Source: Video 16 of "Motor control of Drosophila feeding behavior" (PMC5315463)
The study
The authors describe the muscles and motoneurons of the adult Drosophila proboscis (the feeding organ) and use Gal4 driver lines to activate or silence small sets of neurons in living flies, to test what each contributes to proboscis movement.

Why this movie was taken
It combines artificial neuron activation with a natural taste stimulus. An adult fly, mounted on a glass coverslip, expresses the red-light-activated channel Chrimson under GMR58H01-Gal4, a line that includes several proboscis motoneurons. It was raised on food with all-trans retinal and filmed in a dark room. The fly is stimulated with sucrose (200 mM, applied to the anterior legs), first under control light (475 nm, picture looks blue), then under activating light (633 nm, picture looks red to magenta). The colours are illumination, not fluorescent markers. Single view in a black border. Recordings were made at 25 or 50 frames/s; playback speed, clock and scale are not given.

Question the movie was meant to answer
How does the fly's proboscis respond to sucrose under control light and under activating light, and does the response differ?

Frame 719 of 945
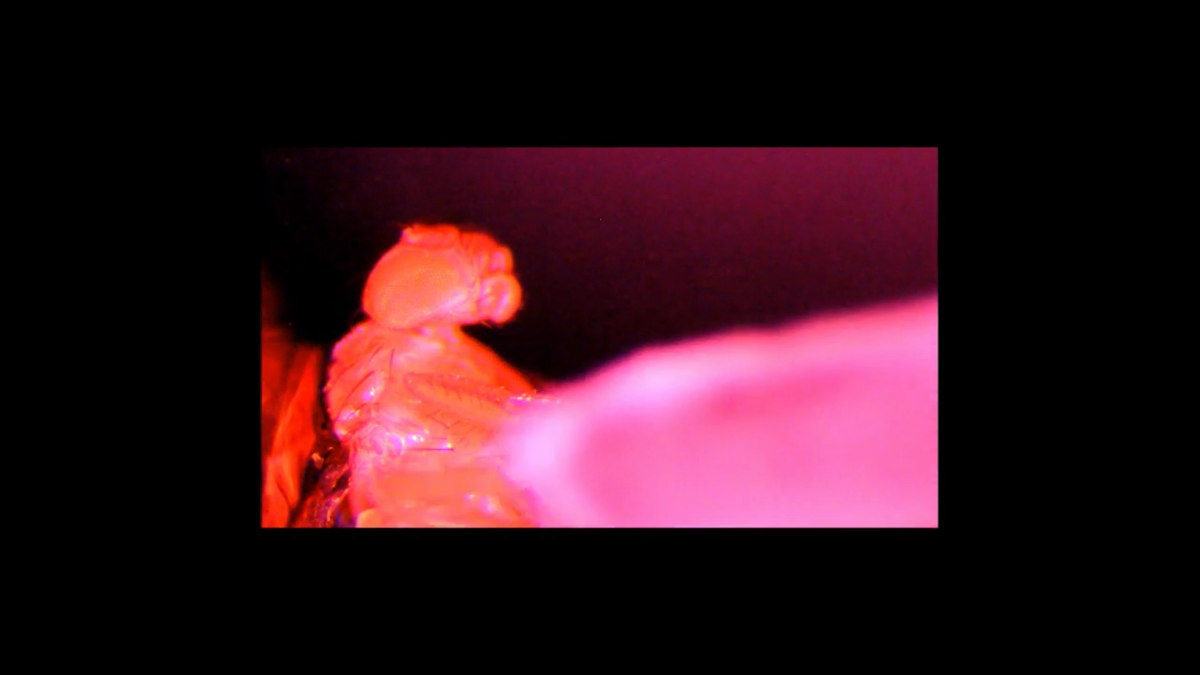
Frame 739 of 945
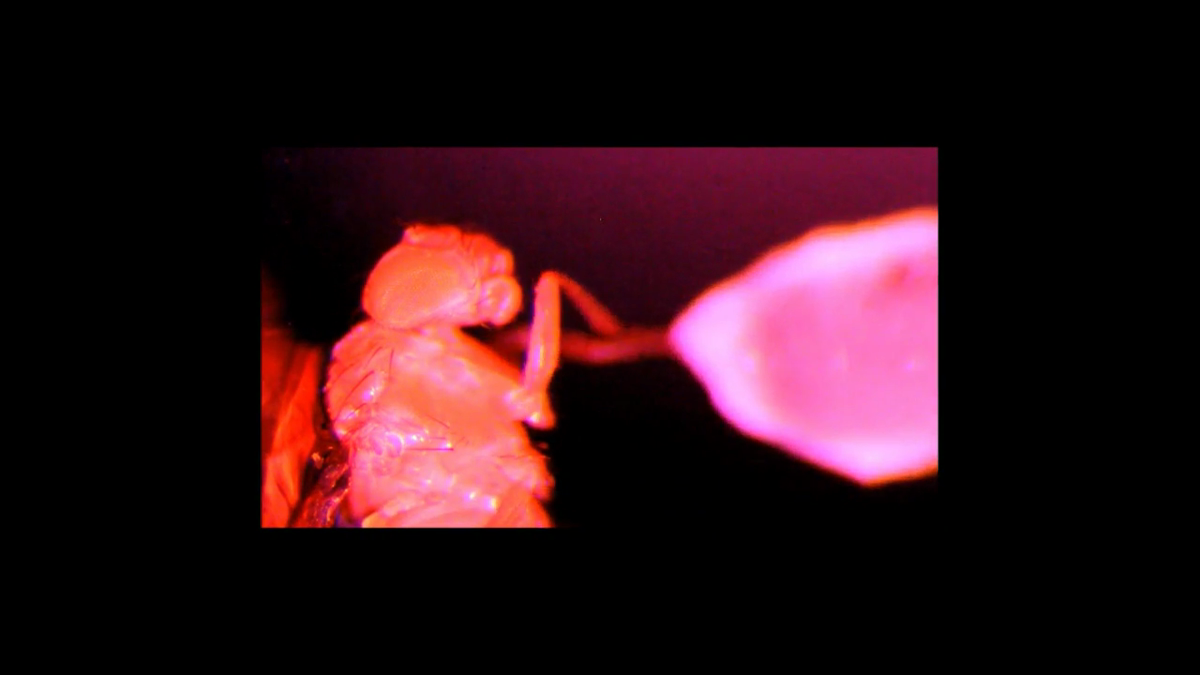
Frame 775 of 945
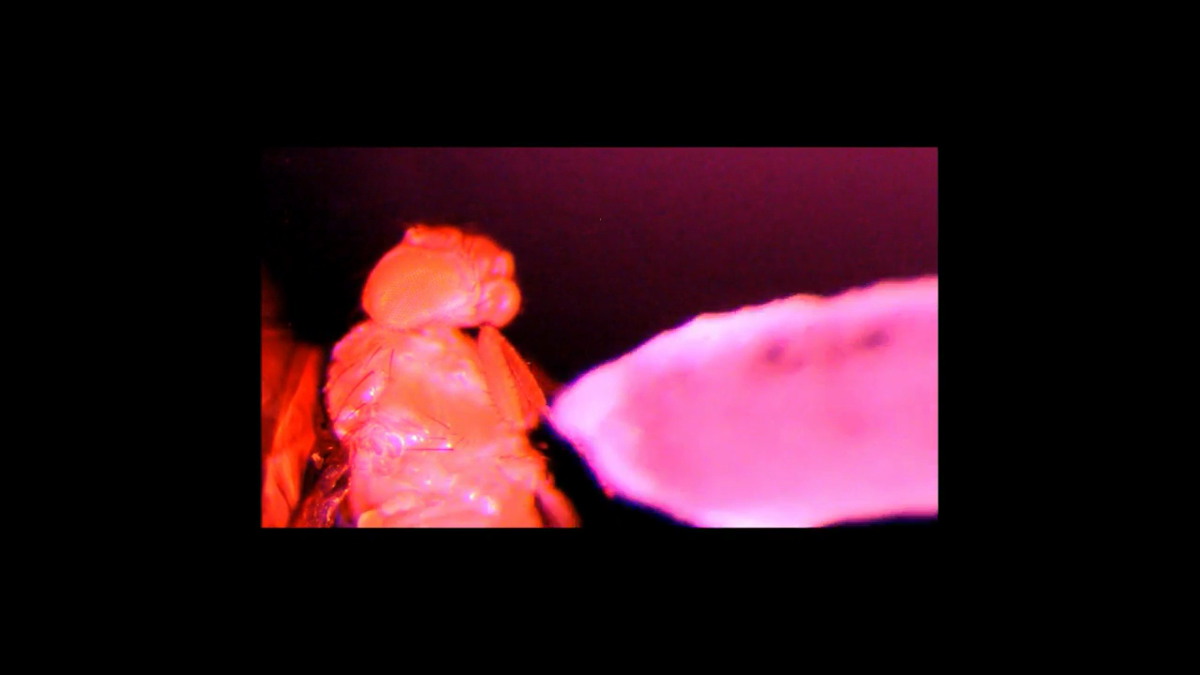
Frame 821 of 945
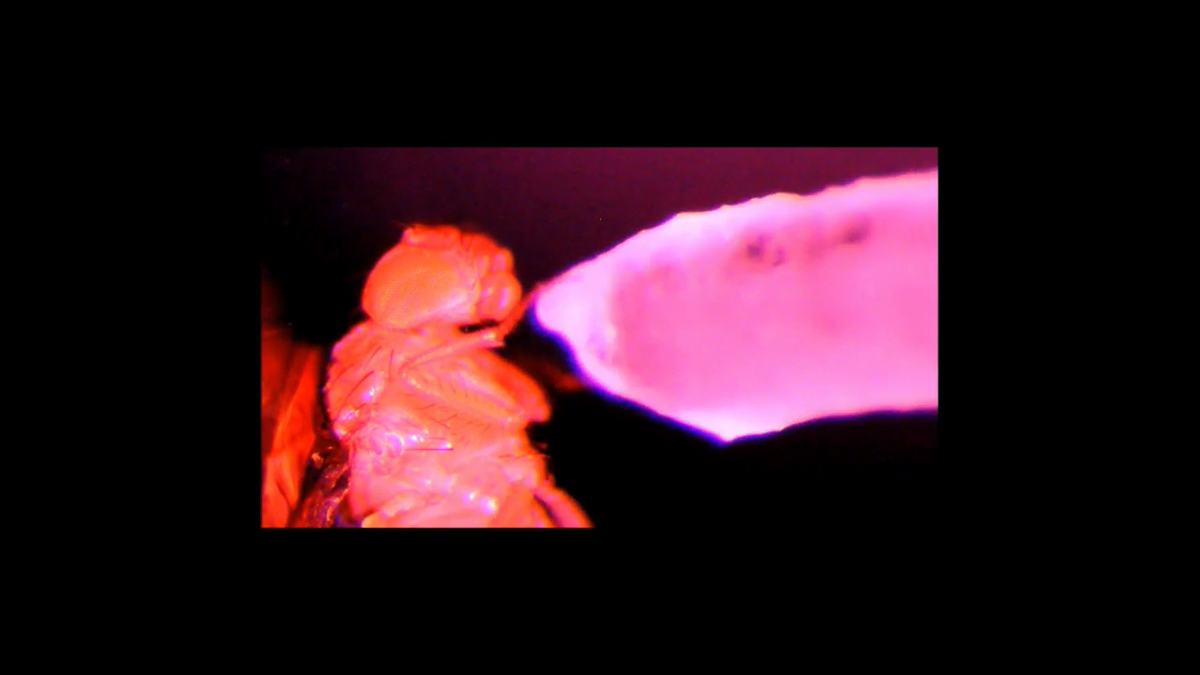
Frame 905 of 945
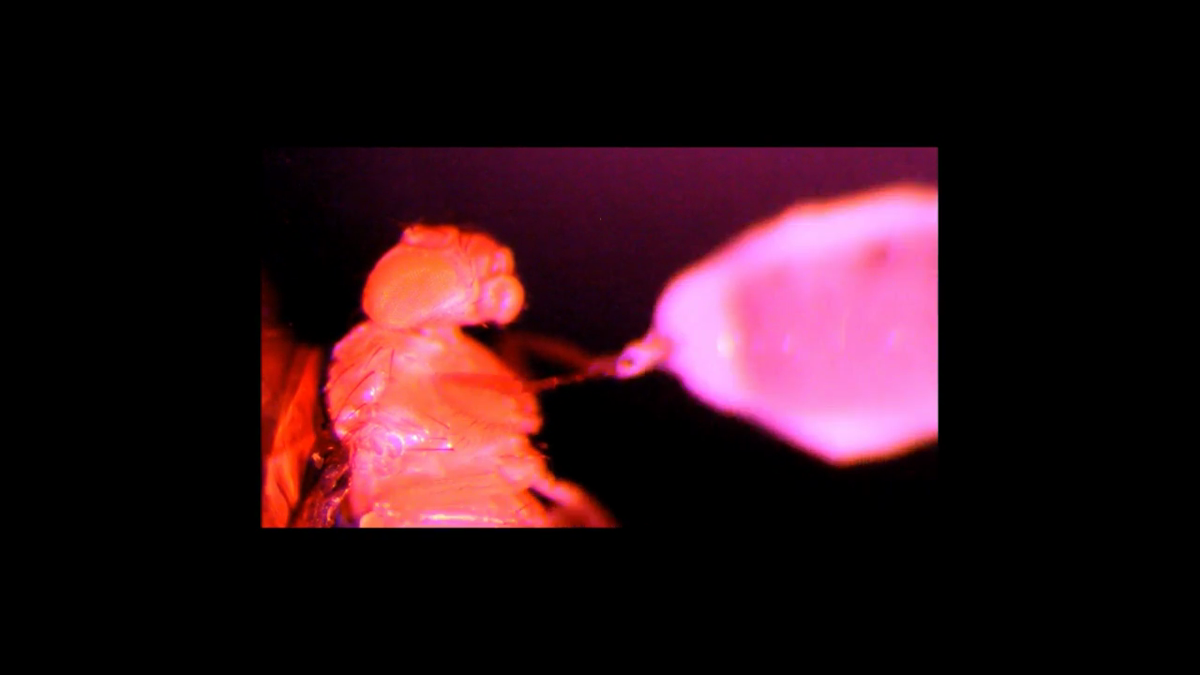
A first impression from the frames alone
Repeated sucrose presentation with firm tarsal attachment gives no proboscis extension under activating light. Seen: full extension follows one brief presentation under control light (about 249-299). Under activating light no rostrum swing or haustellum unfolding appears during or for more than 25 frames after several presentations, although the tarsi meet, overlap and remain attached to the applicator. The legs move freely, so the fly is not paralysed. Inference: activated neurons may hold joints against the reflex or suppress it centrally. Lower hunger or taste responsiveness in a second recording would look the same.

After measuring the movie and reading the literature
Activated retraction neurons block the sugar-evoked proboscis reach
One fly that reached out its mouthparts for sugar under blue light kept them folded under red light through three contacts between its feet and the sugar applicator, which is the result the authors made the movie to show, plotted, and attributed to a retractor motoneuron.

The observation is correct and is the movie's intended result. Under blue light the fly's foreleg is at the applicator near frame 201, and from about frame 249 the rostrum swings forward and the haustellum unfolds. The front edge of the head advances from about 520 to 628 px, then returns to 517 px. Under red light, from frame 591, the tarsi meet the applicator in three bouts, about 719-745, 769-807 and 819-915, the last with the leg stretched and stuck to it. The same edge stays near 522-525 px. So one of one blue presentation, and none of three red bouts, gave extension, in one fly view.

Some red frames show a larger edge value (803-823, 915-945); these are a foreleg or the applicator crossing the head outline, with the proboscis still folded. The template match agrees in clear frames and fails under the applicator or crossing legs.

The reader offered two causes, joints held against the reflex or central suppression, and noted that a less responsive fly would look the same. Within this movie that caution is fair: the file is spliced, the second clip has another exposure, and there is no blue retest after red.

The paper removes most of this doubt. It states that these flies fail to extend to sucrose under red light, citing this movie and Figure 8C, and ascribes this to MN1, a motoneuron of the retractor muscle 1. Figure 9A and F plot almost no extension, from consecutive blue and red stimulations, ten on more than five flies, and control flies extend normally under red. A later study with a more specific driver reports retraction on mn1 activation and impaired retraction on mn1 silencing. Three other Chrimson movies show the proboscis or its parts protruding under red, so red light does not itself stop movement.

Two results do not help. In Video 14 the same line looks retracted when heated, but my measurement did not separate hot from cool. The paper found no retraction defect on silencing this line.

The best explanation is active retraction by MN1 overriding extension, about 85% likely. The failure to extend is seen; MN1 as cause rests on print; whether extensor motoneurons still fire against the retractor is untested. The 'hold' half of the reader's inference is supported, while central suppression is neither needed nor excluded. One legend phrase, 'proboscis extension' for red light alone, contradicts the paper's own text and picture. The finding is real, ordinary and already reported.

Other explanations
1. Lower responsiveness (hunger, habituation, another recording). FOR: the red trial is a separate clip with another exposure and a quiescent fly; fed or starved flies were used; no retest. AGAINST: Figure 9 pairs blue and red from two consecutive stimulations, ten stimulations on more than 5 flies. Not excluded for this one fly; as the main cause about 0.06.
2. Central suppression by other labelled cells. FOR: only some of the labelled cells are identified, and no extensor recording exists. AGAINST: the reported retraction without sugar, and retraction by specific mn1 activation. About 0.05 as the main cause.
3. Co-contraction of muscles 4, 7 or 8. AGAINST for 7 and 8: line VT020958 (MN2, 6, 7, 8) still extends to roughly 80% (Figure 9C,F). MN4 is not tested by that line. About 0.03.
4. Red light alone. AGAINST: w1118>Chrimson extends normally under red, 8 stimulations on 3 flies (Figure 9E); other lines protrude under red. About 0.005.
5. No sucrose contact. AGAINST: tarsi visibly touch and stick to the applicator; content not visible. About 0.005.

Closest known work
Nearest: PMC5315463 (source, opened): same movie, same result, quantified and explained; nothing is left as new. PMC7316511 (McKellar 2020, opened at passages): same retractor role with a specific mn1 split-Gal4; differs in showing retraction from a feeding position rather than a blocked leg-sucrose response in this line, and in finding a silencing phenotype. PMC6986700 (not opened; title and abstract opening seen): mushroom body output neurons inhibit proboscis extension, by different neurons.

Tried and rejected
A first edge measurement failed because the seed missed the head (mostly NaN); corrected and validated on the blue extension. Edge excursions at 803-823 and 915-945 were considered as small extensions and rejected as leg or applicator overlap. The small inward shift at red onset is not claimed. Measuring retraction in Video 14 gave no clear difference (82, 84, 92 px), so that movie is used only as a visual impression. Frozen frames in the red clip are ruled out by continuing frame differences.

